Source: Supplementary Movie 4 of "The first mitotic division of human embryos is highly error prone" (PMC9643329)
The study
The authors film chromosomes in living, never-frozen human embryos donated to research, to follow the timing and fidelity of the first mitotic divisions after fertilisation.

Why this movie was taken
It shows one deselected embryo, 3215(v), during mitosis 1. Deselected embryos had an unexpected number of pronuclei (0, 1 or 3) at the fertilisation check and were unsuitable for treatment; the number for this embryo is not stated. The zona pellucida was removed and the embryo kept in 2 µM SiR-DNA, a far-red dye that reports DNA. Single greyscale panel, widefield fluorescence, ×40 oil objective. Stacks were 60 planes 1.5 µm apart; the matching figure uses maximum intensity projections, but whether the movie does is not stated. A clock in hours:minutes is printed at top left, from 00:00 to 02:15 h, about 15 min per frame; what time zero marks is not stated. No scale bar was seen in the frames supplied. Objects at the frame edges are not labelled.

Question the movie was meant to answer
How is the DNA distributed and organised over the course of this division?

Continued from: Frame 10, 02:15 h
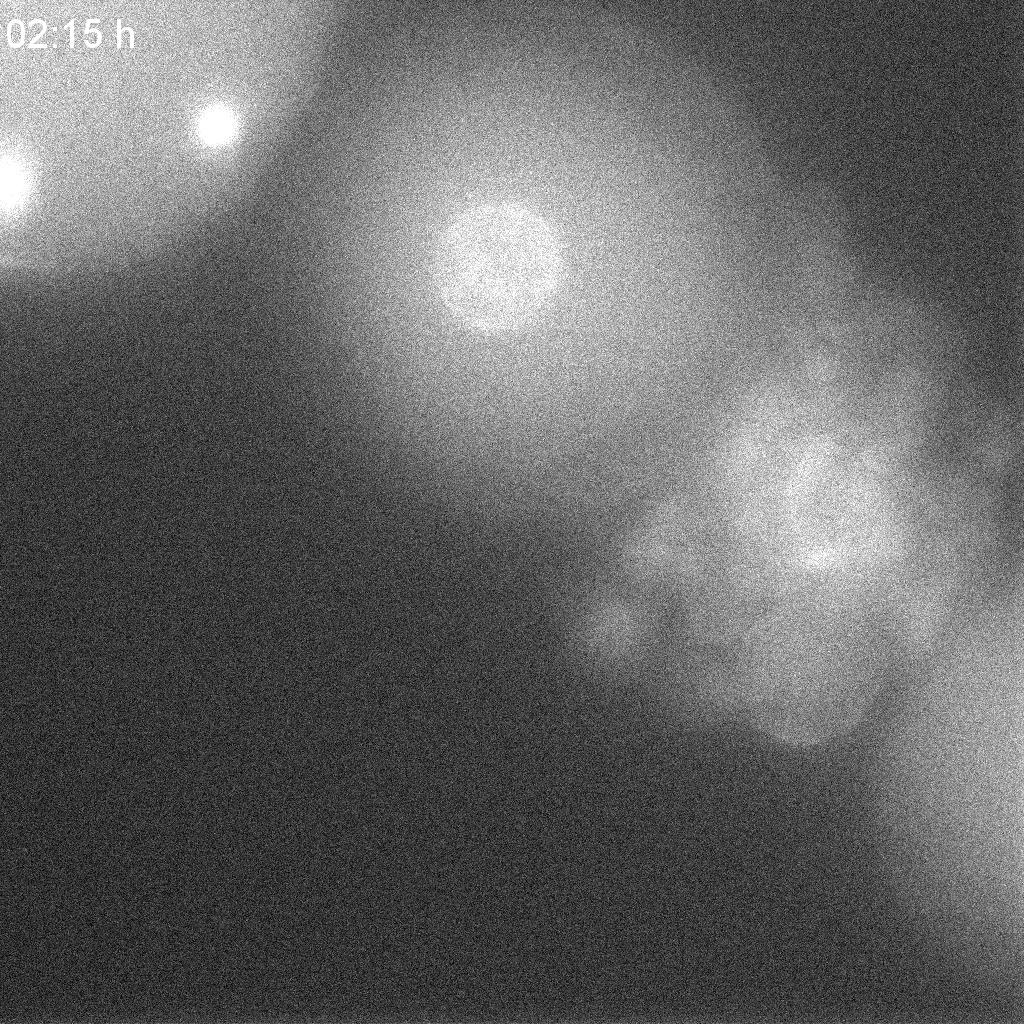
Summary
At the first mitosis, a zygote must split its chromosomes into two sets, cut its large cytoplasm in two and rebuild a nucleus in each blastomere. At 00:00 h this embryo was already in late anaphase, with two separated DNA masses, an early furrow and at least two small bodies between the masses, probably lagging chromosomes or fragments. By 00:15 h the furrow had deepened between two halves of similar width, the masses lay almost three times further apart, and dim lobes bulged beside the neck. By 00:30 h the blastomeres were well separated, with a cluster of lobes between them, probably cytoplasmic fragments, that persisted to the end. The DNA of the daughter that stayed in view looked compact at 00:45 h and formed one smooth, round nucleus by 01:00 h. From 01:15 to 02:00 h, small DNA bodies sat against that nucleus, best read as micronuclei. The nucleus was about a fifth wider by 02:15 h, probably through nuclear import and chromatin decondensation. The other daughter showed a lobed mass at 00:15 h, then moved largely out of view. The spindle and nuclear envelope were not labelled, so their roles are inferred.

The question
The movie answers this partly. At 00:00 h most of the visible DNA was in two groups, and the small bodies between them suggest imperfect segregation. One daughter then packaged most of its visible DNA into a single nucleus but left a small part beside it, which fits the authors' description of this embryo as forming micronuclei. The bodies travelled with the nucleus for 45 minutes and were lost from view at 02:15 h; nothing shows that they fused with it. No continuous path links them to the early stragglers. The bright patches among the lobes from 01:45 h could also be stray DNA, but this is unproven. The other daughter's DNA was last seen at 00:15 h, so equal sharing cannot be judged. Metaphase and earlier stages, including any separation of parental genomes or multipolar spindle, were not shown. A round nucleus does not establish a correct chromosome set.

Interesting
First, the micronuclei lie on the side of the nucleus away from the cleavage site, whereas the stragglers lay between the masses. Either the stragglers caught up and the nucleus turned, or these were other chromosomes, perhaps ones left near a spindle pole. I am fairly confident of the bodies, less so of their source. Filming centromeres and lamin every minute from metaphase would settle it.

Second, the lobes appeared by 00:15 h, while the furrow was closing and before a smooth nucleus was seen. A review proposes that fragmentation responds to micronuclei, and reports detectable DNA in only about 6% of fragments, citing work on rhesus embryos (PMC10875028). Here cortical instability may come first, although it could equally respond to the missegregation itself. The partial ring and bright patch at 02:15 h might hold DNA, but my confidence is low. Membrane, actin and histone reporters, then sequencing of isolated fragments, would test both, with intact-zona embryos as controls.

Third, the nucleus moved from about three quarters of the cell radius from the centre at 01:00 h to about a third at 02:15 h, mostly before 01:45 h. My confidence in delayed centring is moderate, because rotation or a change of depth could mimic it. Three-dimensional tracking with a membrane marker, with and without microtubule or dynein inhibition, would test it.

